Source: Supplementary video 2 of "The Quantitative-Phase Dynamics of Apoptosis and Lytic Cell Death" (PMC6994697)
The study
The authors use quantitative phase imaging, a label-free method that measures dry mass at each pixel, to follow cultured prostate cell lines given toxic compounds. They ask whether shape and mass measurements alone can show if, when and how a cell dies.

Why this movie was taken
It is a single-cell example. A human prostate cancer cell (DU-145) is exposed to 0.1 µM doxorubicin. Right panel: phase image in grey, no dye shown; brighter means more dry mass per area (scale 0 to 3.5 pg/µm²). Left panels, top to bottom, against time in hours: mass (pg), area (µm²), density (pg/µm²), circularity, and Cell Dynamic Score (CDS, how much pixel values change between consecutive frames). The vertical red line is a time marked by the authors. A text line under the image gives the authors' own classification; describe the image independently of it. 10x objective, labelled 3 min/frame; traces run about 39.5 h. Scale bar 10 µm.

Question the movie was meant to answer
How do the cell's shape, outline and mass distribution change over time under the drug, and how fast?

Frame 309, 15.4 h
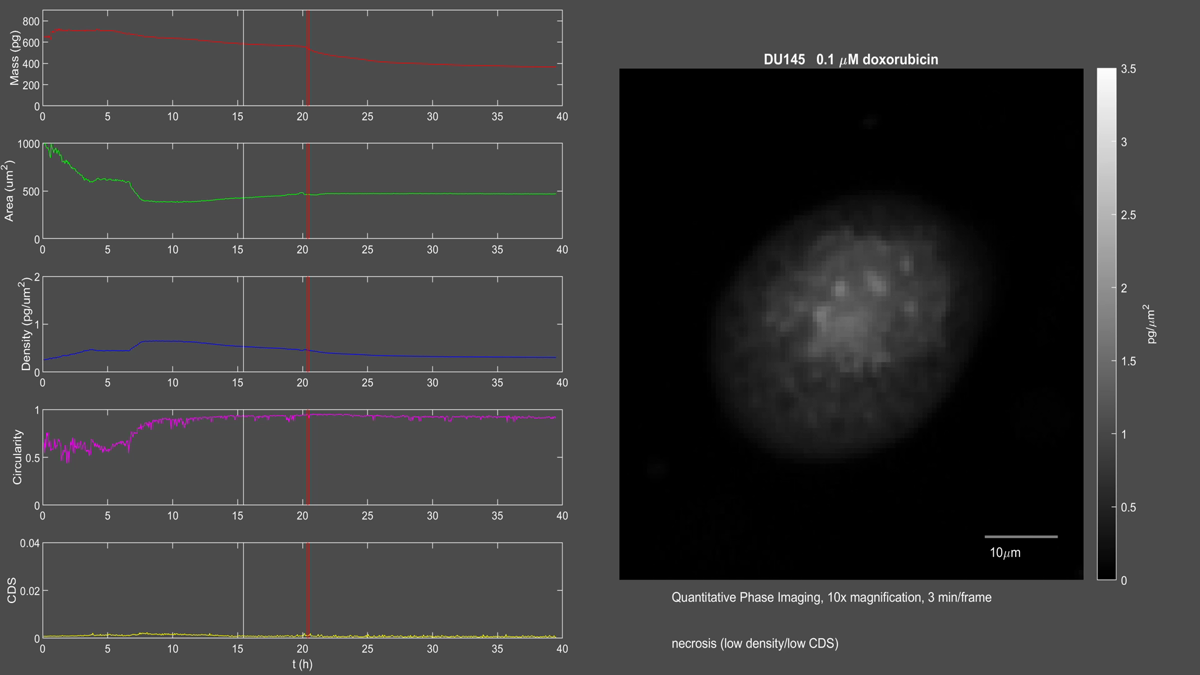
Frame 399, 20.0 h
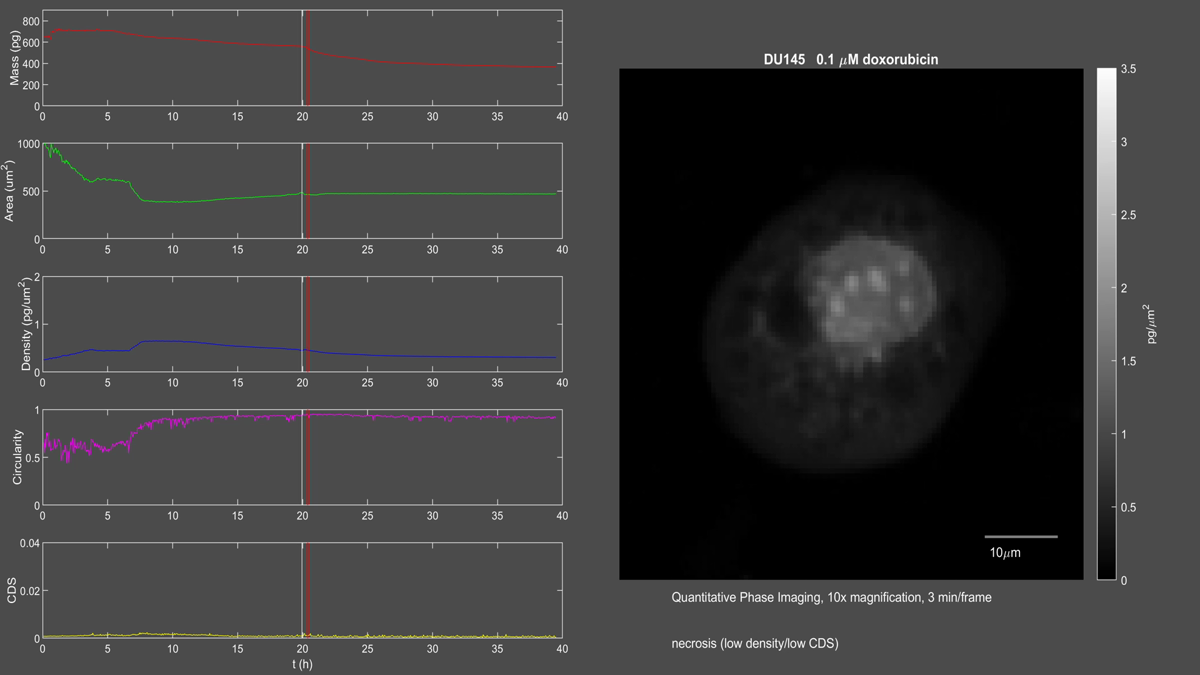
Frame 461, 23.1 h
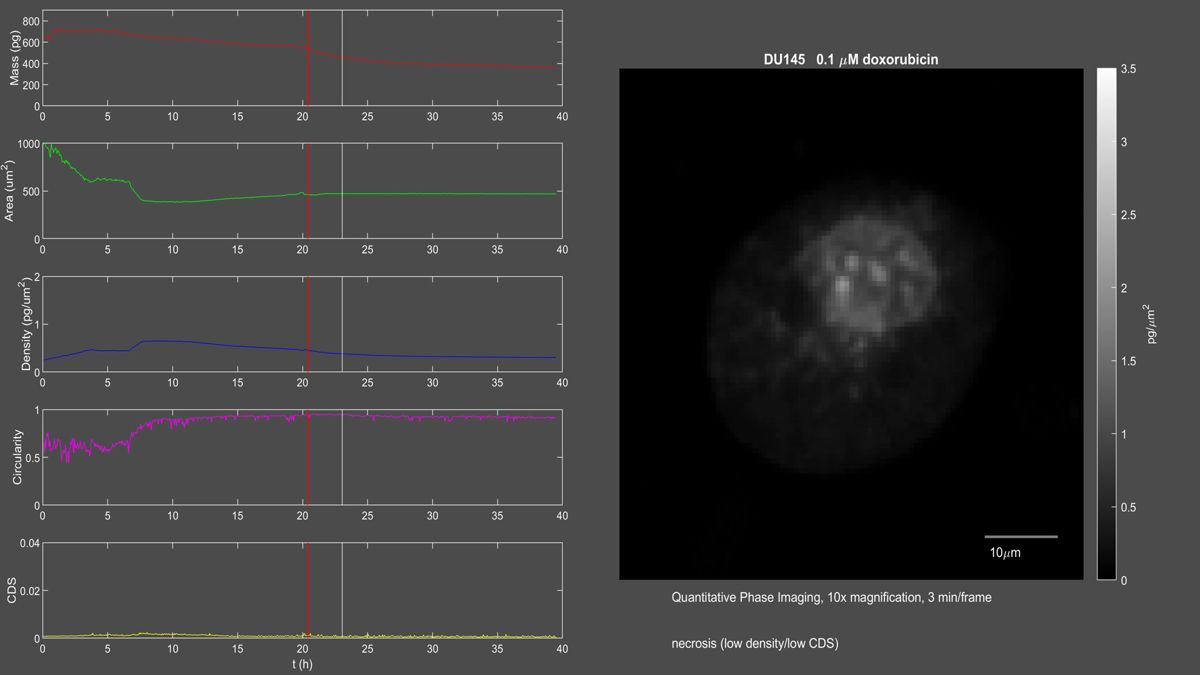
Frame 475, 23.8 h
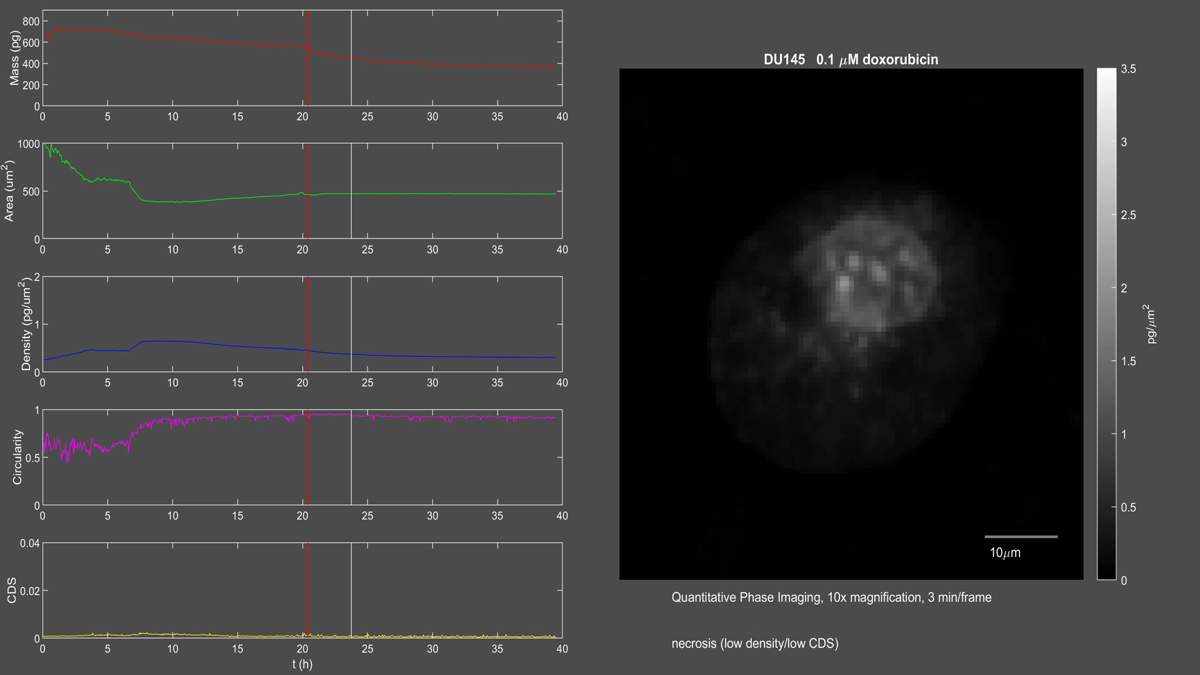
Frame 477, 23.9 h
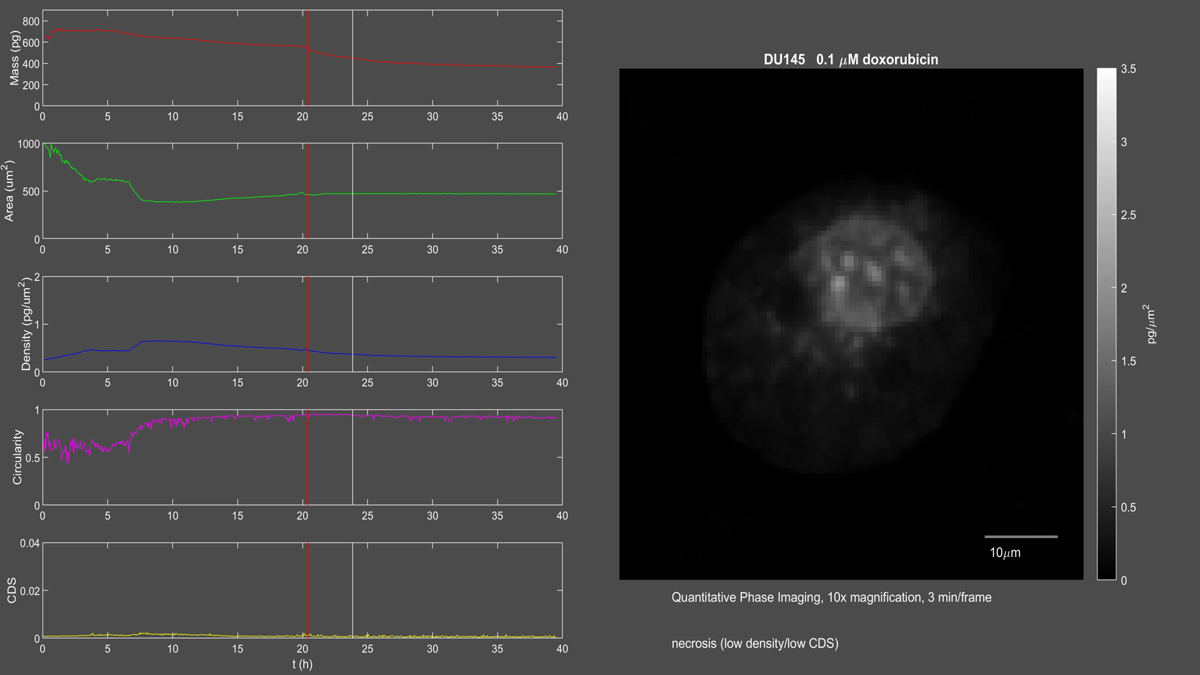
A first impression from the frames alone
The outline steps inward and the cytoplasmic pockets partly refill before dry mass is lost. Seen: at 20.0-20.1 h the outline moves in by 4-5% without measurable mass loss and the low-mass pockets partly fill in. Only afterwards does mass fall, by about 50 pg in an hour. The authors mark rupture at 20.4 h, minutes after this step. Inference: the membrane may first become permeable to ions and small solutes, which releases osmotic pressure, and only later pass proteins, so lesions may start small and enlarge. A release of cortical tension is an alternative.

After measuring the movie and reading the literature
Dying cell's outline retracts as leakage begins
In one drug-treated cancer cell the outline bulged and then pulled in within six minutes with almost no loss of mass, but the contents began leaking so soon afterwards that a real delay between the two events is not proven.

What could not be tested comes first. The movie has no permeability dye and no height, and this is one lytic cell at 6-min sampling; the only other movie shows a fragmenting apoptotic cell. The central timing claim also weakened under a direct test. A two-line fit places the start of fast mass loss at 20.08 h, inside the same interval as the outline step.

What is seen is sound. The cell swelled slowly for about twelve hours. From 19.6 h the swelling sped up, with a bulge at the lower right. Between 20.0 and 20.1 h the outline moved in, in 72 of 72 directions, and area fell 4.8%, the only change above 3.3% in 244 intervals between 10.6 and 35 h. Thresholds agree, and background and nuclear position are steady. The authors' own area trace shows it. Whole-cell mass fell by only 1-2 pg of about 595 in that interval.

Loss then rose from 3.6 to 9.5 pg per 6 min. The first individually abnormal loss comes at 20.2-20.3 h, but a smooth onset at the step explains the same points. 'Before dry mass is lost' should therefore read 'at or up to some minutes before'. The authors' rupture line is 20-30 min later.

The pockets lost contrast in 18 of 22, although two of nine non-step intervals showed smaller falls. This is part of a wider shift: the edge and nuclear region lost about 20 pg and the cytoplasm gained 19. The nuclear region began to fall slightly before the step (19.94 h), which argues against the outline step being the very first event. A projected disc cannot separate nuclear leakage from settling of overlying cytoplasm.

The likeliest account is ordinary: terminal swelling, membrane failure, contraction and leakage as one event. Contraction after swelling at lysis is known in pyroptotic macrophages, as is entry of smaller before larger molecules. Mechanical relaxation or detachment at constant volume remains open. Graded enlargement of lesions is possible but rests on a lag these data do not resolve.

The paper reports swelling, rupture and mass loss and plots a tiny notch in density, without describing the retraction. Its deposited dataset could settle the order by aligning many lytic cells on the outline step.

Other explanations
1. Relaxation of tension or local detachment at constant volume, rupture following: about 25%. For: edge mass moves inward with total nearly unchanged. Against: fast loss fitted to start at the step; authors say lytic cells remained adherent. Cannot be excluded without height.
2. Nuclear barrier failure or settling of the nuclear dome comes first: about 10%. For: nuclear-disc onset 19.94 h against 20.08 h for the whole cell. Against: the pre-step fall is small; at the step most loss is in the left juxtanuclear part, the clean right half losing only 0.8 pg (SD 0.54) and then 2.7; the disc includes overlying cytoplasm.
3. Threshold, drift or focus artefact: under 3%. Three other cells' mass curves in Fig. 3a jump together near 23.6 h, probably technical; at 20.0 h only the lytic cell shows a feature.
4. True vacuole refilling: not needed. Lower cytoplasm gains mass overall and loses fine texture, which lowers pocket contrast too.

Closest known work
Nearest: PMC6294780 (opened, passages): pyroptotic macrophages swell up to 50% over about 13 min and contract again after lysis; Ca2+ and small dye enter before larger dye. Left as new: only the same swell-and-contract pattern seen by dry-mass imaging in one doxorubicin-treated DU-145 cell, with internal mass redistribution. A contraction preceding leakage is not established.
PMC5682879 (opened, passages): small proteins leave before LDH, lysis minutes after pore formation; no outline step.
PMC10987646 (opened, passages): ferroptosis, Ca2+ influx and swelling, then dye and small-dextran permeability, then NINJ1-dependent lysis.
PMC10657445 (opened, passages): swelling induces NINJ1 oligomerisation.
PMC9047449 (opened, passages): phase imaging of necrosis, central phase falls more than in apoptosis; no such ordering in passages read.
PMC11174527 (opened, passages): holographic tomography of death types; no such sequence in passages read.

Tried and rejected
A resolved 6-18 min lag as an established fact: withdrawn after the breakpoint fit. Threshold, drift and focus artefact: rejected. Repeat in the apoptosis movie: area steps up to 17% come from blebs and fragments, and the neighbour's -16% at 499-501 is a cut at the moving crop edge. Nuclear area by steepest edge was unstable (184-213 µm²), so fixed discs of four sizes were used. Tests needed but not possible here: height or volume, PI or dextran timing at seconds, other lytic cells, NINJ1 loss.

